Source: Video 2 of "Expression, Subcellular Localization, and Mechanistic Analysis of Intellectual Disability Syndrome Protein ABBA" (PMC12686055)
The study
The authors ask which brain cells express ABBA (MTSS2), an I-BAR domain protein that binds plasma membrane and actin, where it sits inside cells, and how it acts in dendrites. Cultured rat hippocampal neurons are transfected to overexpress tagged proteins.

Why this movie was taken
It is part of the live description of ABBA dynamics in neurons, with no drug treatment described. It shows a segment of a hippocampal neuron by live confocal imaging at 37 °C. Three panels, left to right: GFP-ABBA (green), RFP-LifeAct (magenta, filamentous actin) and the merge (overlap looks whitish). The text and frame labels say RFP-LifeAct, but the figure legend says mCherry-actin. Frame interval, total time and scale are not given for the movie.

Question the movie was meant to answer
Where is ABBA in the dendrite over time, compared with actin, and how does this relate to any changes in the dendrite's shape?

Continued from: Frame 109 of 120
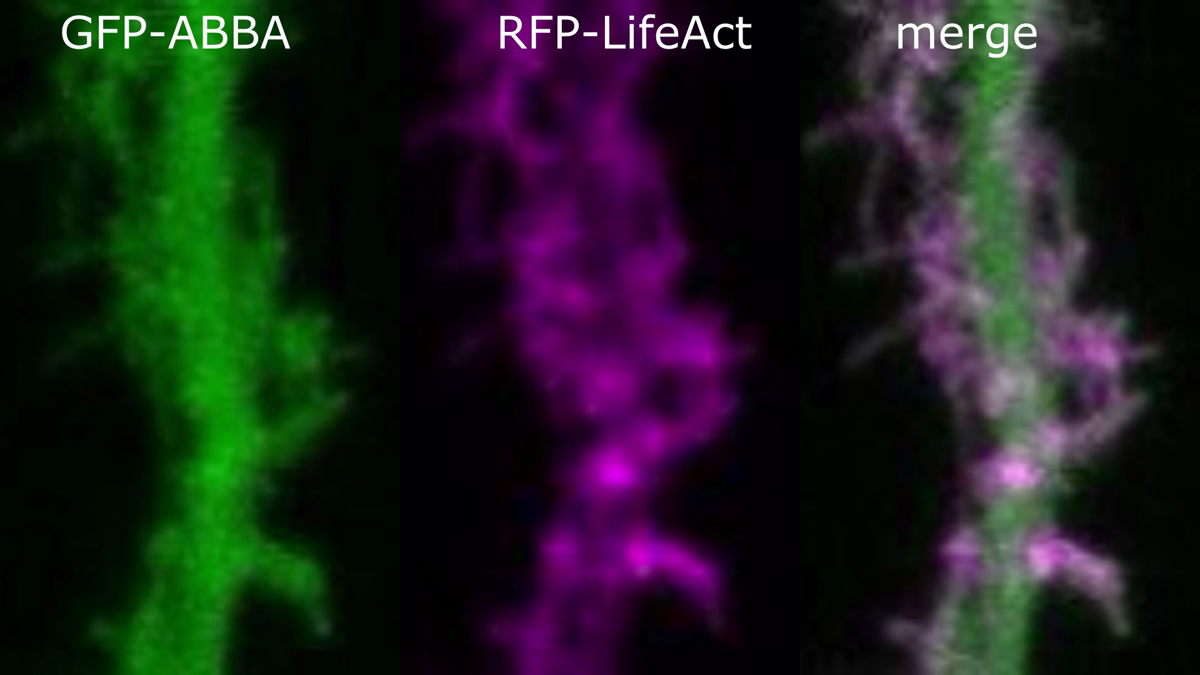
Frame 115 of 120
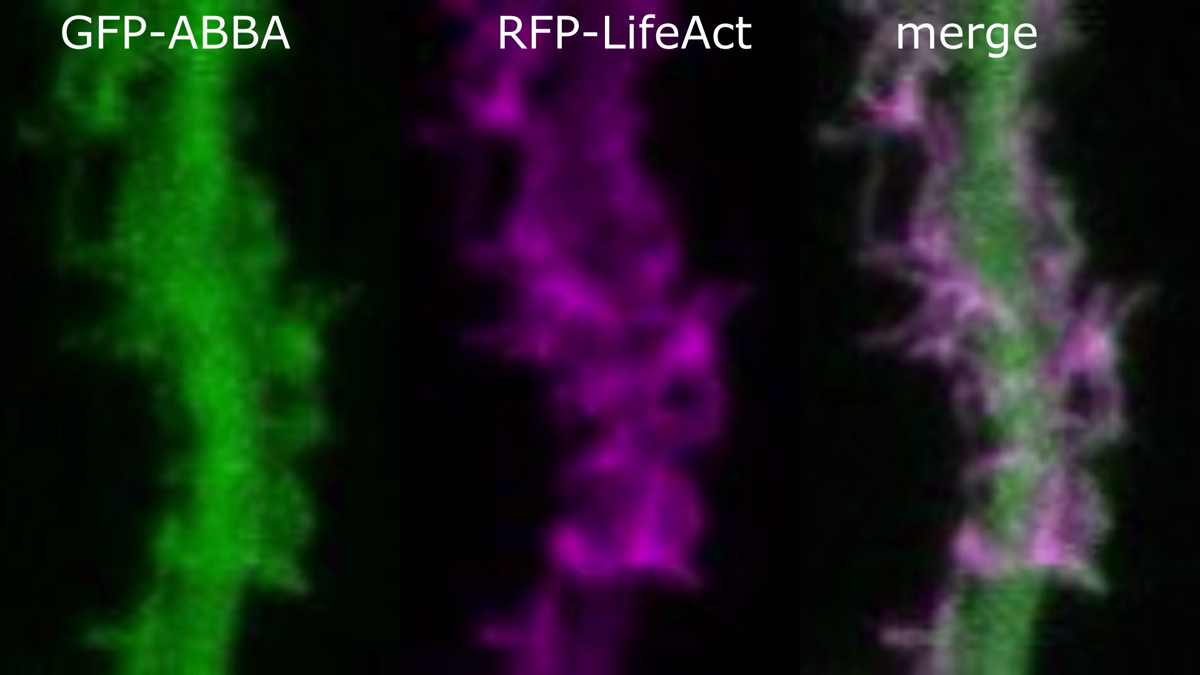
The dendrite spreads the hooked arm into a broad membrane lobe and tightens the loop above into a small, closed ring. LifeAct forms a dense rib inside the lobe that ends near its pointed lower corner, with weaker signal in the sheet around it. Branched actin probably pushed this membrane out along the shaft while the dense rib held the corner, although the arm folding upward could look similar. The ring's lower, outward tip is gone, while the spike at its upper corner is longer and appears forked. The tight LifeAct spot over the shaft has vanished, so it was transient or left focus.

GFP-ABBA fills the lobe out to its edge without brightening there, and the two signals fall off almost together, so this new membrane shows no clear ABBA rim. At the ring's upper corner, ABBA and LifeAct concentrate together, so ABBA is not confined to actin-poor edges.

Opposite, the straight filopodium gives way to shorter spikes on an actin-rich patch, and LifeAct condenses near the hanging process's upper end, where ABBA is also present.

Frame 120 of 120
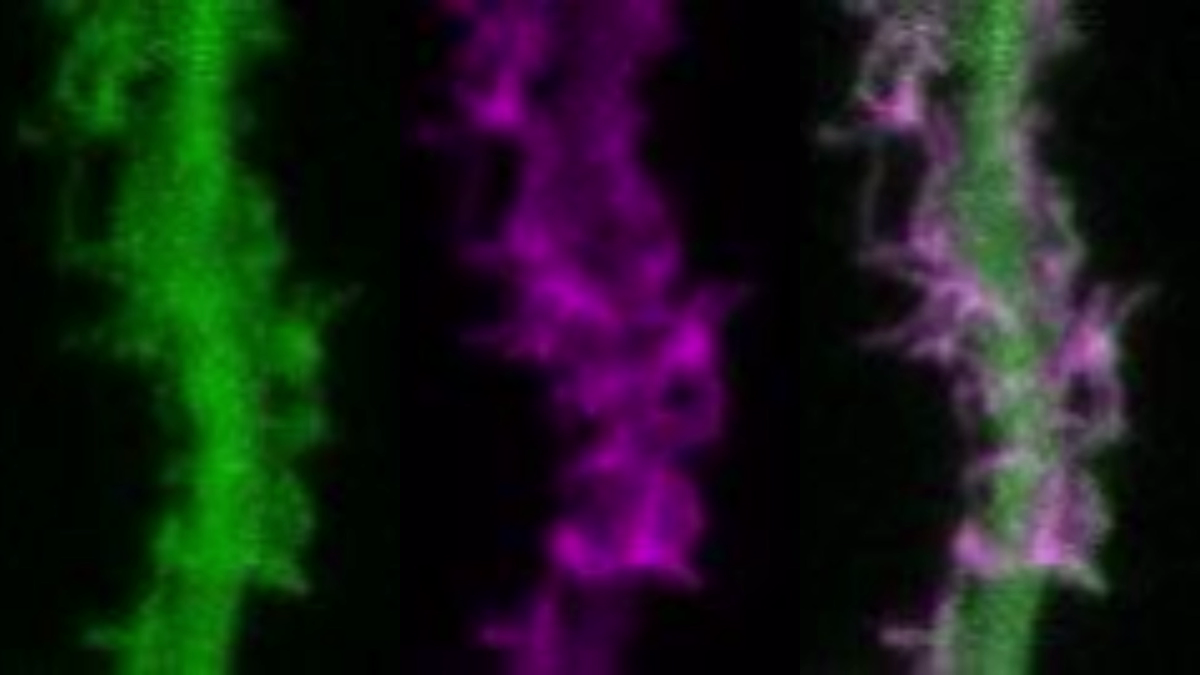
The dendrite shows no new remodelling: the lobe, the closed ring with its forked spike and the opposite spikes all repeat as one held acquisition, so their persistence is unknown. With the labels gone, the veil beside the upper shaft is visible as a looped mesh carrying both GFP-ABBA and LifeAct.

The lobe's dense rib and the actin patch opposite end at the same level across the shaft, so a shift during scanning may have cut them off, and the rib is weak evidence for a structure holding the corner.

Overall, ABBA occupies the shaft and nearly every kind of protrusion. It fills folds more evenly than LifeAct and in several thin processes reaches the tip better than LifeAct does, which fits I-BAR membrane binding alongside a soluble pool. Its apparent lead at outer edges is weaker evidence, because it appears mainly on one side of the dendrite, as a small displacement between channels would produce. The movie does not settle whether ABBA or actin arrives first, or whether ABBA drives the reshaping, since there is no comparison without overexpressed ABBA.

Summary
The dendrite keeps a steady shaft while its actin-rich edge is continually rebuilt. The movie gives no time scale and shows 20 sampled states, each held for about six frames, so times are frame numbers and speeds are hidden. At frame 1, filopodia and a veil already decorate the shaft. One lower stretch of edge passes from fold to fingers (7), back to fold (13), then fingers (19). Rounded, ruffle-like expansions follow (31), then ribs with a thin web (43), a long filopodium (55) that branches (61) and straight spikes (69). Later a fold and curved process (73), a compact lobe (79), a ring-like fold beside a curved finger (91), and a lobe below a small ring (115–120) appear. Opposite sites remodel on their own schedule. Probably branched actin spreads the folds. Dendritic filopodia elsewhere also contain branched, mixed-polarity actin rather than one tight bundle (PMC9998662), and LifeAct cannot distinguish these networks. GFP-ABBA fills the shaft and enters most protrusions, spreading through folds more evenly than LifeAct, which fits membrane binding plus a soluble pool.

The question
The movie answers this partly. ABBA's location is fairly clear: it occupies the shaft, where LifeAct is patchier, and enters new folds and filopodia. It reaches the ends of thin processes better than LifeAct at 43, 61 and 85, while LifeAct is densest inside folds or at bases. ABBA's apparent lead at outer edges is less secure: it appears mainly on one side of the dendrite, as a small displacement between channels would produce, and the lobe at 115 has no ABBA rim. Both proteins concentrate together at the ring's corner at 115, and a filopodium at 103 has little ABBA. ABBA therefore accompanies shape changes, but their order is unresolved. Sparse sampling, focus, and the lack of a membrane marker or a comparison without overexpressed ABBA prevent any claim that ABBA drives them.

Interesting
First, folds and fingers alternate at one site (7, 13, 19) and again at neighbouring sites (69, 73, 79), which could mean a persistent signalling patch switches between actin networks. I am fairly confident of the shapes, less of the mechanism. Faster volumetric imaging with Arp2/3 or formin inhibition would test it.

Second, membrane repeatedly encloses gaps, with LifeAct-rich rims at 55, 61 and 91 and a ring at 120. These could be ruffle cups that take up fluid, or merely touching filopodia. The gaps are clear, but uptake is speculative; fluorescent dextran and a membrane dye would distinguish these.

Third, ABBA can remain where LifeAct weakens. The hanging process loses its LifeAct at 37–48 and regains it at 49 while ABBA stays, and fainter cases follow (69, 91, 109). In the study's companion movie, latrunculin B lowers LifeAct in protrusions by about a third while ABBA there barely changes. ABBA might hold membrane for actin to re-enter, though a soluble pool would also stay. Confidence is moderate for the persistence and low for the mechanism. Simultaneous two-channel imaging with a soluble fluorophore, comparing wild-type with I-BAR-mutant ABBA near endogenous levels, would test it.

